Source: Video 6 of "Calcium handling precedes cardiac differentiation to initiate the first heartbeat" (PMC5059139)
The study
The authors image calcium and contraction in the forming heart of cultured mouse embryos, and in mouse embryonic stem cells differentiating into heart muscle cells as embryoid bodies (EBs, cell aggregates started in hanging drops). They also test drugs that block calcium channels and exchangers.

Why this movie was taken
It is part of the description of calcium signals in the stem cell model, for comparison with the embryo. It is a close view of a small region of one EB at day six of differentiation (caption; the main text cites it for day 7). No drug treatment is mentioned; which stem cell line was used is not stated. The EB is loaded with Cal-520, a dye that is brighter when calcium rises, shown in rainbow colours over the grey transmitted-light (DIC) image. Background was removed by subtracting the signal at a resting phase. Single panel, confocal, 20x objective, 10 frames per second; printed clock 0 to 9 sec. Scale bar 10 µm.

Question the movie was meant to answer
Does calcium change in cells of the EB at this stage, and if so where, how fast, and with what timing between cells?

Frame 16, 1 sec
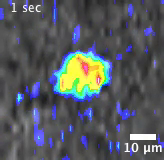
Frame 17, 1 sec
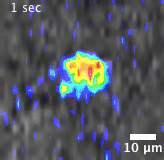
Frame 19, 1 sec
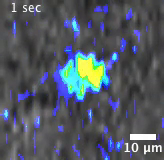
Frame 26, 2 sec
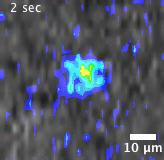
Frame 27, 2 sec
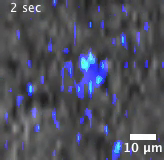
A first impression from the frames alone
Plateau ends abruptly, with calcium clearing within about 0.3 s. Frames show intermediate signal that barely declines for about 0.6 s (first event) or 0.8 s (second), then drops to near baseline in 0.2-0.3 s throughout the domain. A slow, pump-limited recovery would give a gradual decay, so the inference is that supply is sustained and then switches off. Repolarisation, with channels closing or the exchanger returning to forward mode, is one possible switch. The end of store release is another.

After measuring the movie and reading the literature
Early heart-like cell's calcium plateau ends suddenly
In one cell-sized patch of a stem cell aggregate, calcium jumped up twice, sagged to a shelf lasting more than half a second, then fell most of the way to rest within about 0.3-0.4 s; the paper plots this same curve, and what ends the shelf was not tested.

The cause was not tested: this movie has no voltage signal and no drug, and covers one cell-sized domain in one embryoid body. What follows is a confirmed waveform and an inferred mechanism.

The waveform appears in 2 of 2 events. Calcium rises within one to three frames, sags, holds, then falls. The shelf loses 20% in 0.6 s and 15% in 0.8 s; the fall then takes 90% in 0.29 s and 93% in 0.39 s. The half-fall comes within about half a frame across quadrants, with no direction. The shelf is not equally flat everywhere: in the first event one quadrant slopes strongly and another hardly at all.

The display hides low values, which could fake a sudden end. A correction for this keeps the bend but softens the ending. The corrected tail is uncertain because its baseline scatter is large. A shelf-then-switch curve beats a line and an exponential in both events. Dye saturation alone does not explain a shelf that lies below the peak after a faster sag.

The source paper already plots this recording. Figure 2-figure supplement 3G shows the same two events as F/F0, with the same spacing. There the first shelf slopes, the second is flat, and full return takes about half a second. The legend calls them slow oscillations in isolated single cells; the passages I found do not discuss the shelf.

For mechanism, I lean toward an action-potential-like event in which repolarisation ends calcium entry. Day-6 bodies express the exchanger and some L-type channel, and blocking stores did not abolish transients in crescent-stage embryos. But the ryanodine receptor is also expressed by day 6, and nifedipine had little effect on stage 0 oscillations. Recordings in human stem-cell cardiomyocytes show that calcium duration follows action potential duration yet outlasts it more than twofold. The end of store release stays a serious rival.

The paper likens such cells to the slow stage 0 oscillations. This cell peaks faster and repeats sooner than the values stated for those. However, its peak-to-half time is within their plotted range, its corrected fall is close to the fastest embryo region, and some embryo regions have shelves too. I therefore give the idea of a distinct, action-potential-type event only one chance in five.

The test is voltage and calcium together in day-6 cells, with L-type channels, exchanger and stores blocked separately. The finding is real, already in print as a plot, and probably ordinary heart-cell physiology.

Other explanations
1. End of store release (RyR/IP3R): 25%. For: Ryr2 up by day 6. Against: store block did not stop crescent-stage transients, but that is embryo tissue, not these cells. Untested here.
2. Exchanger alone, reverse mode then forward mode: a sub-form of the best explanation. For: exchanger blockers stop stage 0 oscillations. Not separable here.
3. Display cutoff or colour table creating the step: 5%. For: the cutoff sharpens the last 0.1-0.2 s, and the colour spacing is assumed. Against: bend survives correction and is in the F/F0 trace.
4. Dye saturation or slow buffering: 5%. Against: the shelf lies at about 60-70% of peak after a faster sag; a monotone dye curve on one exponential does not give fast-slow-fast. Kinetic buffering not tested.
5. Two overlapping cells or a second release within one event: 10%. For: regional shelf slopes differ (1-79%/s in event 1). Against: sub-blocks fall together. Contraction or focus shift was not measured separately.

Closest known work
PMC5059139 (opened, source): nearest; same recording and waveform plotted. Left as new: only the comment on the shelf and its quantification.
PMC6078349 (opened): voltage and calcium together in human iPSC-cardiomyocytes; calcium duration correlates with action potential duration, and calcium reaches its minimum after repolarisation (CaT90 790.7 ms, APD90 326.3 ms). Same principle; later, human cells.
PMC2671137 (opened): human ESC-cardiomyocytes, voltage-gated entry triggers ryanodine-sensitive release; supports rival 1.
PMC4161048 (opened): voltage plus calcium in embryonic zebrafish heart; nifedipine largely removes calcium transients; notes exchanger export can be slowed or reversed by depolarisation. Different species, beating heart.
PMC12385180, PMC12175672, PMC6695920: seen in search results only, not opened.

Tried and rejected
Straight-line and exponential decays: worse than shelf-then-switch in 2 of 2 events. Cutoff as sole cause: rejected. Travelling offset: none detected at 0.1 s resolution. Duplicate frames: none, minimum difference 5.05. Dropped from my first version: that the fall is faster than in any embryo region, since the uncorrected 0.1-0.2 s becomes about 0.3-0.35 s with the cutoff correction and the comparison traces were smoothed and uncorrected. Replication in other movies: not possible. Nine literature searches found no separate report of this waveform in day-6 mouse EBs, which is weak evidence because the search covers titles and abstracts only.

